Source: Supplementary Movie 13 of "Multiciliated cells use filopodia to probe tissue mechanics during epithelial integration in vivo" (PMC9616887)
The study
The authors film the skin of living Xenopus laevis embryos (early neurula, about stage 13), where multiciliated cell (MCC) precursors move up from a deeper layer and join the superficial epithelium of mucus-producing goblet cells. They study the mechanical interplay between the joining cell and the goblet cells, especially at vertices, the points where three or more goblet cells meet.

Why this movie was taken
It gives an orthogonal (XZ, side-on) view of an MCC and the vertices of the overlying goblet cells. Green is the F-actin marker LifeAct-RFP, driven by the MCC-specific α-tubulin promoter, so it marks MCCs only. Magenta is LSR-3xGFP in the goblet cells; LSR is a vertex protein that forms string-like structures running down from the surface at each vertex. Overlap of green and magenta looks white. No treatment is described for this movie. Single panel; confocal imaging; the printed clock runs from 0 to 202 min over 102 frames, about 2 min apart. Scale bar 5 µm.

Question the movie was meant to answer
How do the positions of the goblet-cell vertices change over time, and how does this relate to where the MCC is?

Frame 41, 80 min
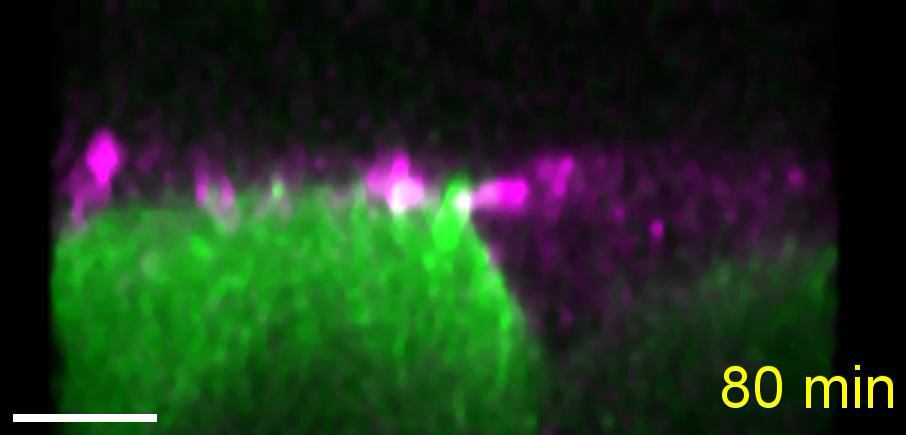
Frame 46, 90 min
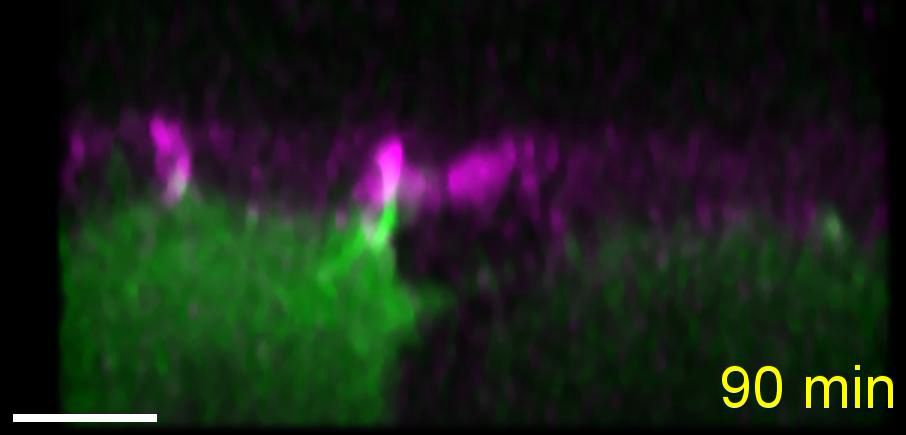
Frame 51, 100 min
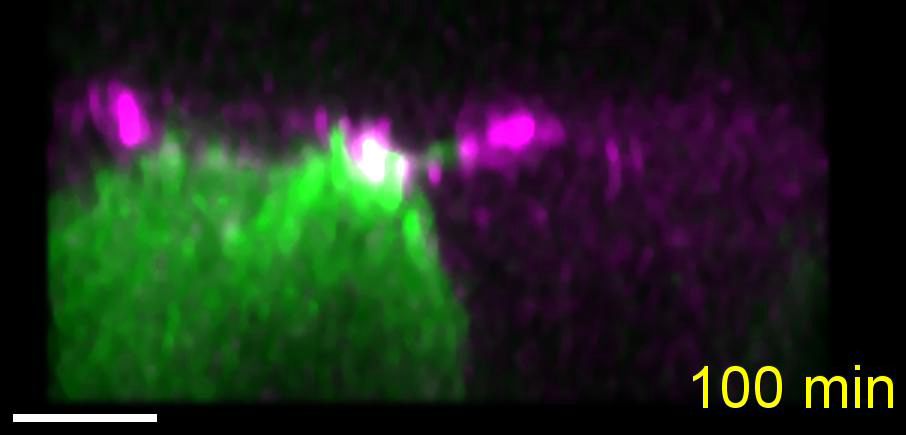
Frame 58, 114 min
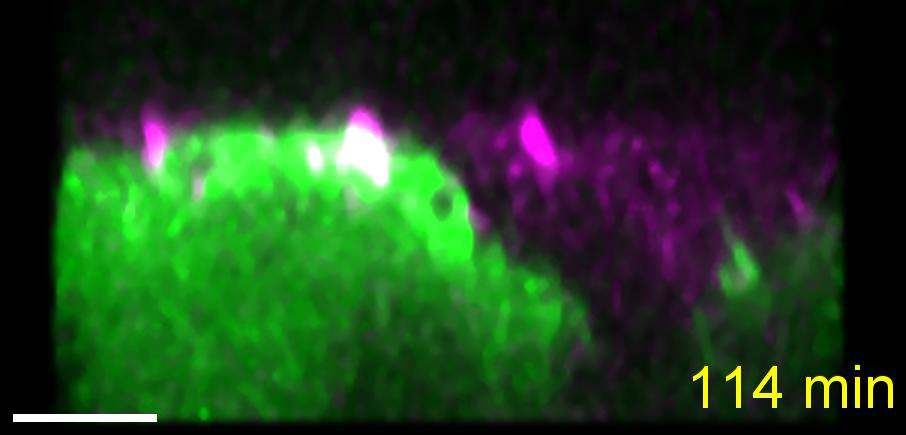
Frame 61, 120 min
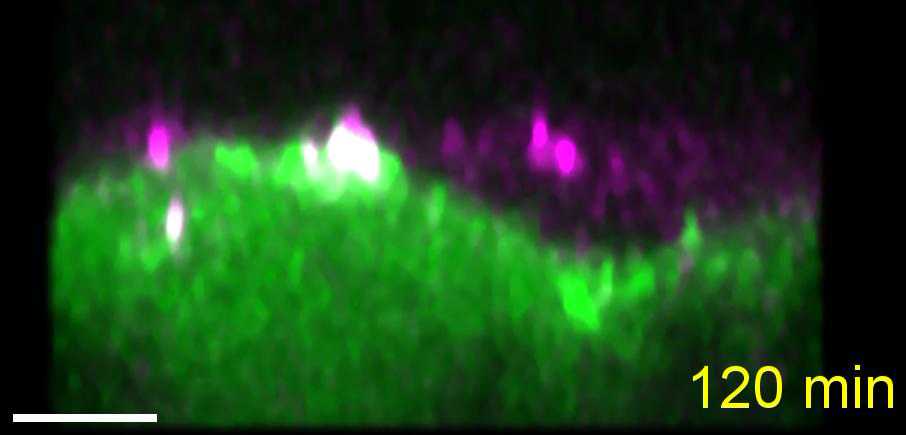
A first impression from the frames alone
The MCC appears to switch vertex partners, giving up an almost closed pair to build another. Frames: the first-far pair closes from about 13 to 4 µm by 90 min. The strand toward the far vertex then disappears by 102 min, and the outer-first pair closes from about 8 to 1 µm by 192-202 min, under a LifeAct cap. The MCC abandons the pair nearest to merging, although later protrusions still reach toward the far vertex (130-134, 160 and 182 min). Known: MCCs in this skin probe junctions and anchor at high-order vertices. Inference: the cell may compare vertices by stiffness, adhesion or order, and commit only after a failed trial. Alternatively the far attachment simply broke, or the section shifted.

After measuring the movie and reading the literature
Joining skin cell shifts its grip between corners
In one filmed frog skin cell, the ciliated cell pushing up lost its grip on one corner between surface cells, whose closing gap reopened, kept a second corner, and strengthened its contact with a third that moved closer to the second.

First, what could not be shown. The final merging of the outer and first vertices is known only in side view, and nothing here measures force, stiffness or adhesion. The idea that the cell compares vertices and commits after a failed trial is therefore untested.

An MCC rising under the goblet layer has to settle where goblet cells meet. In this one cell the first and far vertices approach until about 90 min and separate from about 96-100 min, while outer and first approach until they cannot be told apart in X near 200 min. MCC LifeAct on the far vertex collapses between 70 and 88 min, as the cell's edge withdraws, and apical LifeAct starts to rise at the outer vertex in the same interval. The first vertex stays occupied.

Two facts weaken a clean switch. The outer LSR string already met the MCC from about 28 min, so the contact was strengthened, not founded. And the MCC edge returns toward the far side by about 114 min and sends protrusions there until 182 min, without regaining the vertex.

The sizes need correction because the side view hides depth. In the authors' en-face panels of this cell first-far shrank only to about 5.5-6 µm: halved, not almost closed. Outer-first was still 8.5 µm at 132 min, down from 10.8 at 92; X alone gives about 5.7.

In Movie 12 a cell under four vertices loses actin at two, where a junction lengthens again, and keeps two, which close from 5.3 to 1.8 µm. That pair was already shortening before release and was the shorter one. So redistribution of overlapping grips fits 2 of 2 contact-loss cells followed over time, but giving up a shorter junction for a longer one holds in only 1 of 2.

The cause of release is open. Simple detachment suffices for the recoil. A competing MCC marked by the authors lies on the far side, and the far vertex ends beyond its starting distance, but MCC actin does not build up on it.

The paper already reports and plots loss and reopening for this very cell and shows MCCs touching successive vertices. Its plot stops at 140 min and omits the second pair. Searches found no report of such an exchange, in titles and abstracts only. The remainder is modest. Tracking every vertex in the original stacks after 132 min would settle whether the second pair truly merged.

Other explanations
1. Passive detachment and recoil (the authors' use of the movie). Explains the reopening, not the outer closure. For: far LifeAct falls before reopening. Active or passive release cannot be told apart. 50% that the loss itself was passive.

2. A competing MCC on the right draws the far vertex away or crowds the cell. For: a dim second green cell at the right from about 80 min, marked as competing by the authors; final first-far of 19 µm exceeds the initial 13 µm in X, more than return to rest. Against: LifeAct on the far LSR spot stays at baseline after 80 min. 30% as a contributor.

3. Projection. The XZ view hides Y: outer-first at 132 min was 8.5 µm en face against about 5.7 in X. It exaggerates both closures but does not abolish them to 132 min. About 35% that the final outer-first merging is mainly one vertex passing in front of the other. LifeAct over the outer vertex could likewise be MCC body in projection, not a grip.

4. Tissue flow, elongation or rotation. For: the far vertex keeps moving away after 140 min. Against: one pair shortens while the other lengthens, so not uniform stretch; rotation of outer-first remains possible. 20%.

5. Section shift or bad frames: spacings continuous across the jump. Under 5%.

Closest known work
PMC9616887 (source; opened) is nearest: same cell, same loss and reopening plotted; successive vertex contacts and choice of vertex proposed. Left as new: only the concurrent strengthening at the outer vertex and shortening of outer-first, in one cell, with a partial parallel in the paper's own Movie 12.

PMC12274442 (calcium transients in apical emergence; opened at vertex passages): MCCs probe, remodel and anchor at high-order vertices, anchoring unaffected by 2APB; no release or recapture in the passages seen.

PMC6037471 (Drosophila vertex sliding; abstract opening only): vertices joined by a contracting interface move independently; no inserting cell.

PMC11500814 (tension remodelling, fourfold vertices; abstract opening only): a rosette model; no external cell pulling.

Seven searches of titles and abstracts gave no paper on an intercalating cell exchanging vertex pairs.

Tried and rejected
Jump at 124-126 min as a section change: rejected, all vertices shift together. Brightest LSR point as far vertex: underestimates length, strand end used. Magenta strand as an MCC process: not supported; en face it lies along the shortened goblet junction. Outer vertex as a brand new partner: dropped, string contact exists from about 28 min (supplied stills). Selection by vertex order: not testable. Capture of far by the rival MCC: no lasting LifeAct rise on it. Movie 3 as a repeat: dropped, clock and layout match this cell. Limits: Movie 12 vertices hand-seeded with snapping to branch points; Movie 13 tracks seeded by hand from the kymograph; Fig. 6i coordinates hand-read.

